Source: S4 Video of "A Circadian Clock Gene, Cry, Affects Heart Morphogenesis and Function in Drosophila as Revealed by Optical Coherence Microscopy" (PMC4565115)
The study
The authors use label-free optical coherence microscopy (OCM) to follow the heart of the same living flies non-invasively from larva through pupa to adult, measuring its structure and function, and test what silencing the circadian clock gene dCry in heart and mesoderm does.

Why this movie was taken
It is one of a stage series (S1 to S7) describing the heart at successive stages. This one is a pupa on day 2, about 32 h after pupa formation, imaged around abdominal segment A1. Genotype is not given in the caption; probably the control, 24B-GAL4/+. Top: transverse M-mode (2D + time) OCM view, grey levels showing backscattered light; no dye or fluorescent marker. Bottom: plot of heart chamber area (µm², axis 0 to 2000) against time (s), with a red asterisk at the current time point. About 6.2 s in 399 frames; M-mode images were acquired at 128 Hz. No scale bar on the image.

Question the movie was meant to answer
Does the heart chamber change in size over time at this stage and, if so, how much and with what rhythm?

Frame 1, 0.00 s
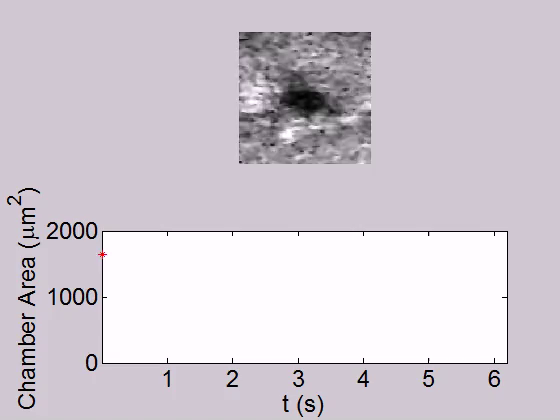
The fly heart is a muscular tube under the dorsal midline, seen here in cross-section near A1. Paired muscle cells enclose a lumen of haemolymph, which scatters little light, so the chamber appears as a dark gap within brighter tissue; the strongly scattering patches beside and beneath it are probably fat body.

When the tube beats, a myogenic pacemaker depolarises the muscle cells, calcium rises and the myofibrils squeeze the lumen; calcium removal and elastic recoil then let it refill. At A1 the larval tube is aorta rather than heart chamber. In other work, the larval A1 to A4 aortic myocytes are reprogrammed during metamorphosis to gain contractile properties and become the adult heart, while much of the posterior larval heart dies [PMC10822924]. The larval aorta has no ostia; some of its wall cells become ostia later [PMC10744189]. Circumferential actin fibres are still present at 26 to 28 h [PMC9604979], so about 32 h is probably early in this rebuilding, thought to be driven by ecdysone. The series says the heart restarts on pupal day 3, which implies a stop before then. The recording tests whether A1 moves at all.

At the start the chamber is open, with a flattened, uneven lumen of about 1,650 µm² on the trace. A patent lumen fits relaxation between beats or a quiescent tube held open; one frame cannot separate them. The wall is not resolved from surrounding tissue, so myofibril condition can be judged only from whether the lumen moves.

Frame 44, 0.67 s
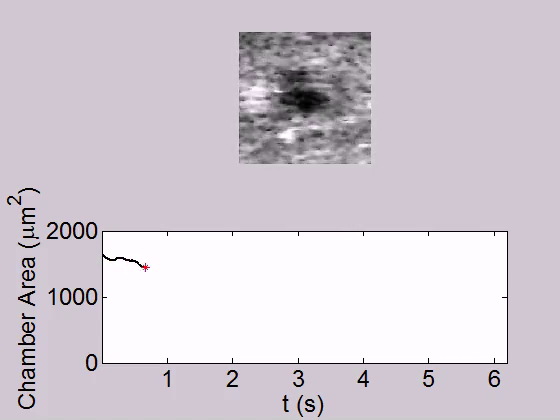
The tube has not delivered a beat in this interval: the A1 chamber stays open and haemolymph-filled. Its traced area sags unevenly from about 1,650 to 1,450 µm², roughly 12%, but the dark lumen in the image keeps its size to within about 2% and the tissue beside it holds its position. A synchronous twitch would squeeze the lumen quickly and then let it refill. A larval heart recorded in other work at about 4.4 beats per second [PMC7324573] would already have completed nearly three cycles.

This weakens the idea that the tube was caught between fast beats, though a slow rhythm is still possible: in the younger pupa of this series, filmed near A7 at about 16 h, the heart beats about 1.4 times a second and nearly closes its lumen. Because the visible chamber does not narrow with the trace, weak tonic shortening or haemolymph moving out of the segment is unlikely to explain the sag. The traced boundary is probably wandering through the speckle at the lumen's edge.

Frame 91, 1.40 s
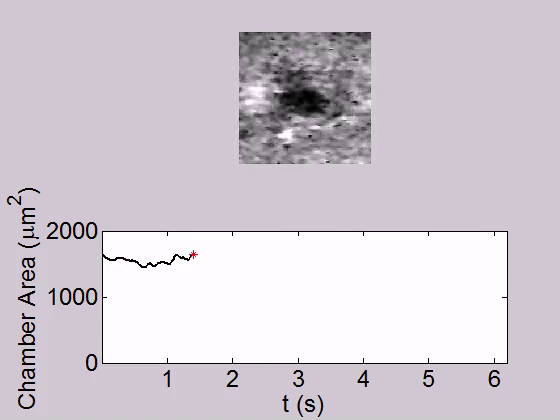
The A1 segment still has not beaten: its traced area returns from about 1,450 to 1,650 µm² without the chamber ever closing. This argues against the slow beat suggested earlier, because the low never deepened into a squeeze. The trace recovers in small steps, the fastest a gain of roughly 9% between 1.03 and 1.15 s, followed by a slight dip and another rise. Relaxing muscle should instead give one smooth refilling after an obvious contraction, with the walls moving apart, and the visible lumen stays within about 2% of its usual size.

The irregular changes are therefore probably speckle altering the traced boundary. The muscle cells at A1 are probably quiescent, with the tube held open mainly by its matrix: in other work, loss of either Pericardin or the alary muscles collapses the lumen, but the A1 to A3 alary muscles themselves fragment during metamorphosis [PMC10822924], so their help may be fading. The movie cannot tell whether the pacemaker is silent or the remodelling cells cannot respond to it.

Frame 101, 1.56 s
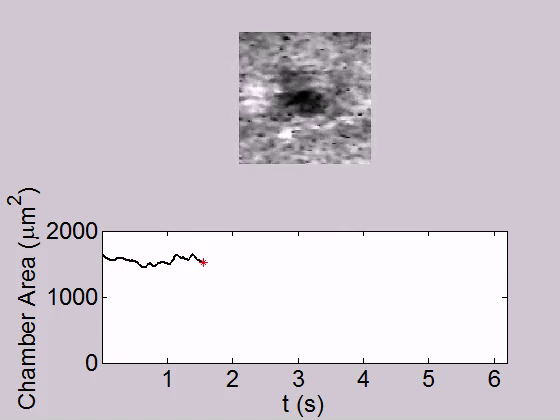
The A1 heart segment remains open and has still not delivered a recognisable beat. Its measured lumen area slips from about 1,650 to 1,530 µm², roughly 7%, with most of the loss in the first 0.08 s and a slower decline after that. This is quick enough for cardiomyocyte shortening, so timing alone cannot exclude a feeble twitch. However, the area stays within the range already covered without a beat, and the lumen's outline changes irregularly instead of narrowing steadily from its walls, while the neighbouring scattering tissue holds its place.

Two small area peaks, near 1.15 and 1.40 s, might hint at a weak rhythm, but two unequal bumps do not establish a period; regular repeats would be needed. Fluctuating speckle at the traced edge is still the likelier explanation, which fits cardiomyocytes that are probably mechanically quiet during remodelling. Residual contractions too weak to move the wall measurably would look the same.

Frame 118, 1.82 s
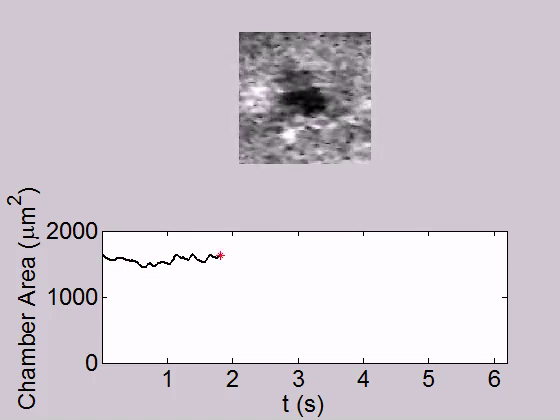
The A1 segment stays open while its traced area returns to about 1,640 µm², regaining the roughly 7% just lost. The gain is quick, mostly between 1.60 and 1.65 s. The area then slips by only 2 to 3% and is back near its earlier level by 1.82 s.

This third peak follows the previous two at a similar spacing, about 0.25 s, which might suggest a feeble rhythm near four per second. But the next dip is too shallow and recovers too early to continue that pattern, and the first second showed no such repeats. More tellingly, a myogenic rhythm should rock the walls in and out, and neither the lumen nor the adjacent scattering tissue moves with these peaks.

Boundary noise is therefore the better explanation. If the pacemaker is firing, the remodelling muscle cells at A1 turn it into no visible squeeze and probably little pumping here.

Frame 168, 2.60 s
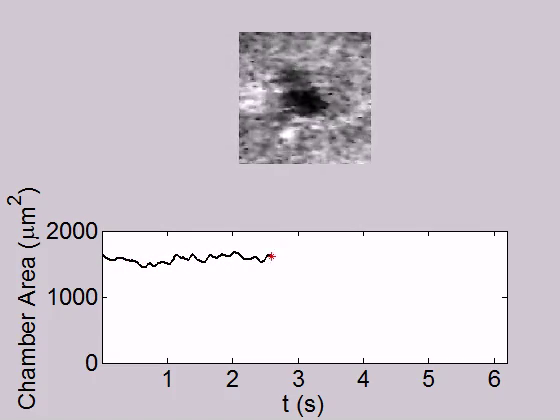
The A1 segment is still open and unbeating, and the possible four-per-second rhythm has not held. Instead of another evenly spaced bump, the traced area climbs to about 1,690 µm² near 2.05 s, the largest so far. It then falls in two stages, pausing near 2.3 s, to about 1,530 µm² and is back at roughly 1,620 µm² by 2.60 s. Pacemaker-driven contractions should repeat with a similar depth and spacing, but these differ in both.

The fall is about 9% over 0.4 s, slow and interrupted for a synchronous twitch. At the high point the dark lumen is no larger than before, opposite walls have not separated, and the fat-body-like tissue beside it stays put. Patchy shortening by a few muscle cells cannot be ruled out, but it would have to leave the overall chamber outline unchanged, so tracing noise fits better. The tube is probably held open passively and moving little haemolymph here, consistent with a pause during remodelling.

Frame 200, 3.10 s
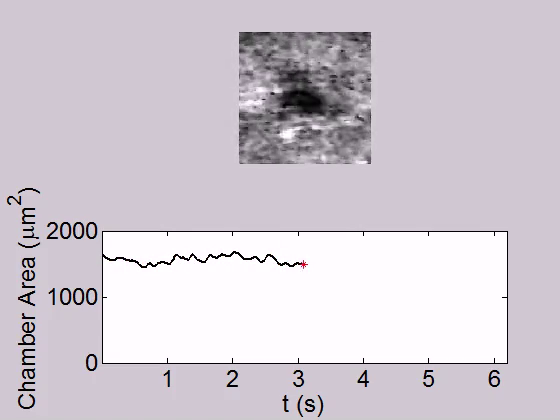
The A1 segment still has not beaten. Its traced area falls from about 1,620 to 1,500 µm² by 2.77 s, then hovers between roughly 1,470 and 1,510 µm² to 3.10 s. A twitch would be followed by calcium removal, relaxation and refilling, but the trace drops 7 to 9% and stays down. The visible chamber does not shrink to match: the lumen remains plainly open at its earlier size, and the scattering tissue beside and beneath it does not get pulled inward.

The low level resembles the one near 0.65 s, with the broad high near 2.0 s between them, so a slow undulation of about two seconds may underlie the small bumps. One cycle cannot establish a rhythm, and since the lumen itself does not follow the trace, drift in the traced edge is likelier than tonic shortening or haemolymph shifting under body pressure. Halfway through, the area has stayed within about 1,450 to 1,690 µm², so A1 is probably pumping very little.

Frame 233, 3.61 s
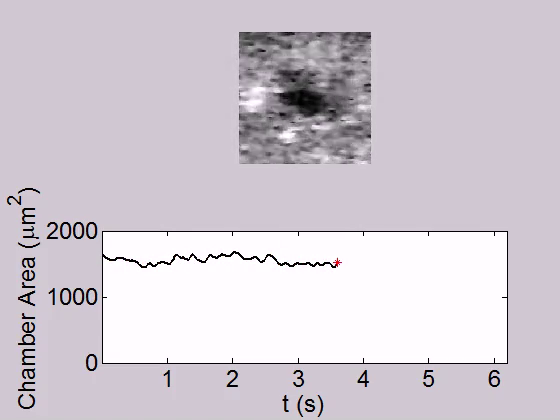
The A1 segment enters its steadiest stretch so far, with the lumen open and no beat. Its traced area stays near 1,480 to 1,520 µm², dips to about 1,460 near 3.56 s, then recovers to roughly 1,530 by 3.61 s. That last gain, about 5%, is quick but lies within the earlier range, and the lumen's opposite walls do not visibly part. A low level held for about 0.8 s without a squeeze or refill suggests the muscle cells are producing no coordinated twitch.

The ripples here are only 2 to 3%, smaller than the earlier 7 to 9% swings. That difference need not mean those swings were muscular, because the visible chamber kept the same size in both stretches; the speckle around the edge may simply mislead the trace more at some times than at others. This low has also outlasted the one near 0.65 s, which weakens the two-second undulation.

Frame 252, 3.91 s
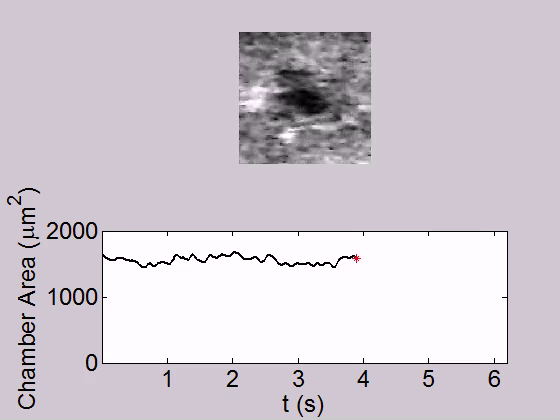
The A1 segment stays open and unbeating while its traced area climbs from about 1,530 to 1,600 µm² by 3.71 s, then holds near 1,600 to 1,630 before easing to roughly 1,590 at 3.91 s. Counted from the low at 3.56 s, the gain is about 10% in 0.15 s, fast enough for muscle relaxation. But no squeeze came before it, only a long low level, and the visible lumen does not widen: opposite walls do not separate and the fat-body-like tissue holds its place.

The trace seems to shift between two levels, near 1,500 and 1,610 µm², and this rise follows the one near 1.1 s by about 2.4 s. Two unequal cycles are not a rhythm. Release of tonic shortening, or haemolymph pushed in from elsewhere, should enlarge the lumen itself, so a shift in the traced edge is the more likely cause and the tube is probably still passive.

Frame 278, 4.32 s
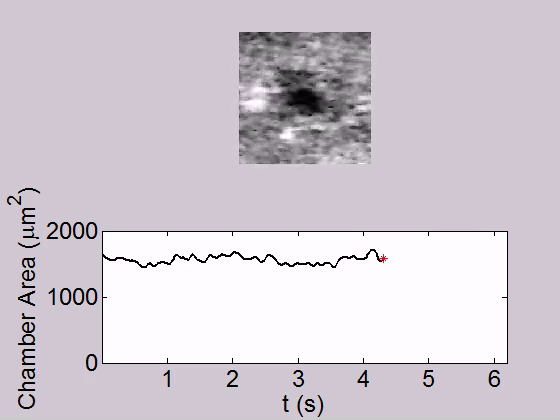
The A1 segment's trace makes its sharpest excursion so far, but the tube itself does not visibly move. The traced area holds near 1,580 to 1,590 µm² until about 4.05 s, climbs to a new maximum of roughly 1,730 by 4.15 s, then drops about 10% to near 1,550 by 4.27 s and ends at about 1,590. Both limbs are as fast as muscle, and starting with a widening does not by itself exclude a beat: in the older pupa of this series, at about 64 h and the same segment, brief widenings of the trace coincide with changes at the chamber's side walls.

Here those wall changes are missing. At the peak the dark lumen is no larger than in the quiet moments before it, and the scattering tissue beside it stays in place. A pulse of haemolymph from elsewhere or a brief relaxation of tone should have opened the chamber, so edge-tracing error is the likeliest source. The peak comes near the time a two-second undulation would predict, but it is a 0.2 s spike rather than a broad high, so it supports that rhythm only weakly.

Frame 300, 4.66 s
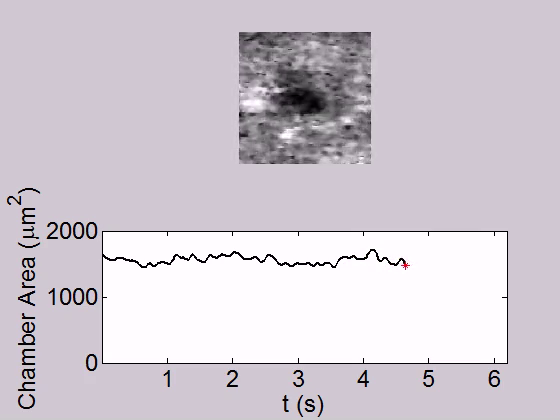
The A1 segment stays open and produces no beat, though its traced area falls in two steps. It holds near 1,580 to 1,590 µm² until about 4.38 s, falls to roughly 1,500 by 4.49 s, rebounds to about 1,590 at 4.60 s, then drops about 7% to near 1,490 by 4.66 s. The last fall takes only about 0.06 s, quick enough for a twitch, but the visible lumen does not narrow with it: opposite walls do not approach each other and the scattering tissue alongside does not move inward.

Passive recoil of the tube after the 4.15 s spike would leave swings that die away around one resting level. Instead, the second rebound is about as high as the first and the next dip goes lower, so recoil is unlikely. Unequal peak spacing, about 0.18 then 0.27 s, gives no steady pacemaker rhythm. Feeble shortening confined to a few remodelling cells cannot be excluded, but with the chamber outline unchanged, tracing noise is the better explanation.

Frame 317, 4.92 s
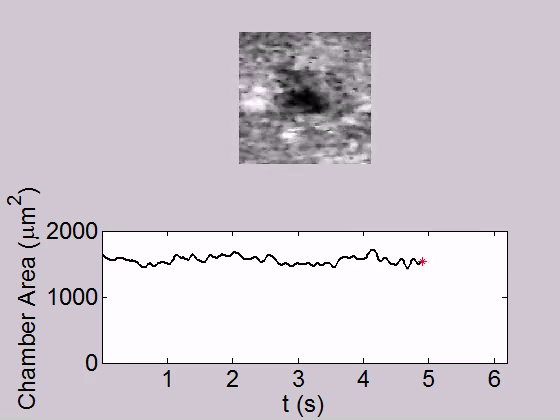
The A1 segment stays open as its traced area reaches its lowest value so far, about 1,440 µm² near 4.69 s. The trace then rises about 9% to roughly 1,580 by 4.78 s, falls about 4 to 5% to near 1,510 by 4.87 s, and is back at about 1,540 by 4.92 s.

This fall-then-rise order is what a beat would give, and the last three lows are about 0.2 s apart, so pacemaker-driven twitches near five per second need considering. However, the second dip is only about half as deep as the first, and the preceding peaks were unevenly spaced, so two short cycles do not establish a rhythm.

A rhythmic squeeze should also bring the walls in and out, and the dark lumen keeps the same size through both dips while the fat-body-like tissue stays put. Tracing noise is therefore likelier than twitching, and the muscle cells at A1 probably still move little haemolymph.

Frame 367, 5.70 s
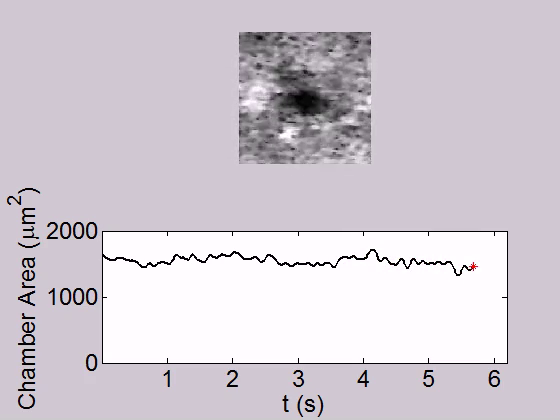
The A1 segment's trace shows its most beat-like shape so far, but the chamber itself does not contract with it. After about 0.4 s of near-steady area, around 1,500 to 1,550 µm², the trace falls about 14% in roughly 0.1 s to a new minimum near 1,330 at 5.45 s. It regains about two-thirds of the loss, reaching about 1,470 by 5.57 s, dips to around 1,410 and ends near 1,470.

Falling quickly from a quiet baseline and then recovering is what a weak twitch followed by relaxation would give. A twitch that removed a seventh of the lumen should draw bright wall tissue into its dark rim. At the low point the rim does not brighten, the dark core is as broad as in the moments around it, and the scattering tissue stays put. The likeliest reading is an edge-tracing error; a contraction limited to a few cells, too small to shift the outline, remains possible.

The five-per-second pattern has also failed, because its dips faded before this isolated event.

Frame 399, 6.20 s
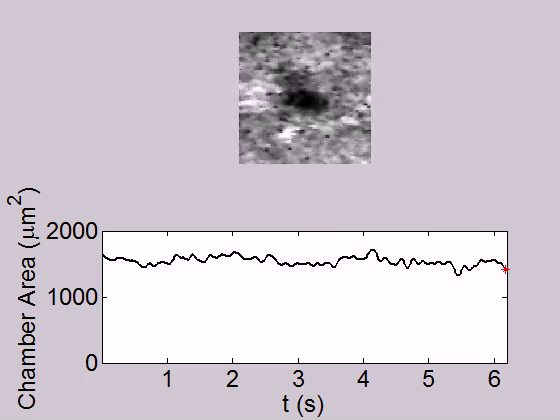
The A1 segment ends the recording open and without a recognisable beat. After its deepest low, the trace recovers slowly, from about 1,470 to 1,550 µm² by 5.87 s. It holds near 1,550 to 1,570, then loses about 9% after 6.03 s to finish near 1,420. The lumen neither refills nor narrows visibly with these changes: the dark core stays broad and the tissue beside it is not drawn inward. The recovery therefore says little about muscle relaxing, and the final fall is probably more wandering of the traced edge.

Over 6.2 s the traced area stays between about 1,330 and 1,730 µm², with no closure or lasting rhythm, and the visible chamber keeps its size to within about 2%. The muscle cells at A1 are therefore probably in mechanical arrest, or close to it, while larval aorta is rebuilt as adult heart. The fly can probably tolerate this because its oxygen transport does not depend on the heart [PMC10710430]. Rare beats, or beats in other segments, remain possible, and pacemaker activity was not measured.

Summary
The fly heart is a tube of paired muscle cells. When they shorten together they squeeze out haemolymph; when they relax, the tube refills. At A1 the larval tube is aorta, and in other work its cells are reprogrammed during metamorphosis to become contractile adult heart [PMC10822924].

Here the A1 segment stayed open for all 6.2 s and never gave a recognisable beat. Its traced area wandered around roughly 1,550 µm²: it sagged to about 1,450 by 0.67 s, rose to about 1,690 near 2.05 s, held near 1,500 from 2.8 to 3.5 s, peaked at about 1,730 at 4.15 s, dipped to about 1,330 at 5.45 s, recovered, and ended near 1,420. The dark lumen in the image did not follow these swings; its size stayed constant to within about 2%.

Candidate rhythms near four and five per second and a two-second undulation did not persist. The muscle cells at A1 are therefore probably mechanically quiet while remodelling, with the tube held open passively. The swings are mostly, perhaps entirely, tracing noise.

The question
The measured chamber area changes only slightly and with no stable rhythm. It ranges from about 1,330 to 1,730 µm², within 10% of its average for about 97% of the time, and the lumen never closes. The frames at 0.00, 1.56, 3.61, 4.66 and 6.20 s all show an open chamber, and even at the 4.15 s peak and the 5.45 s dip the visible lumen is no wider or narrower than just before and after. In other pupae of the series, the trace does report moving tissue: at about 16 h, near A7, the lumen nearly closes about 1.4 times a second, and at about 64 h, near A1, irregular peaks go with changes at the side walls.

The movie therefore answers the question for A1 during these seconds: there is no regular or strong beat and no detectable change in chamber size. It cannot exclude rare beats, very small local shortening, activity elsewhere in the heart or a silent tube with an active pacemaker. The younger pupa was filmed at a different segment, so the comparison with it mixes age and place.

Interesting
1. The tube rests open instead of collapsed. In other work, losing Pericardin or the alary muscles collapses the lumen, yet the A1 to A3 alary muscles fragment during metamorphosis [PMC10822924], so the matrix may carry more of the load now. I am confident that it is open but unsure why. Depleting Pericardin or ablating alary muscles at this age, then measuring lumen area, would test this.

2. The trace dips about 14% near 5.45 s like a weak twitch, but the chamber's rim and dark core do not change with it. I am fairly confident that this is a tracing error, less so that no cell twitched at all. Minutes-long recordings with a heart calcium reporter, plus repeat tracing, would show whether the pacemaker fires while the wall stays still.

3. A dimmer zone persists against the dark core, on its probably dorsal side. It could be part of the lumen, pericardial space or remodelling wall. I am fairly sure it persists but cannot identify it. Three-dimensional OCM matched to confocal sections with heart muscle and pericardial cell markers could.

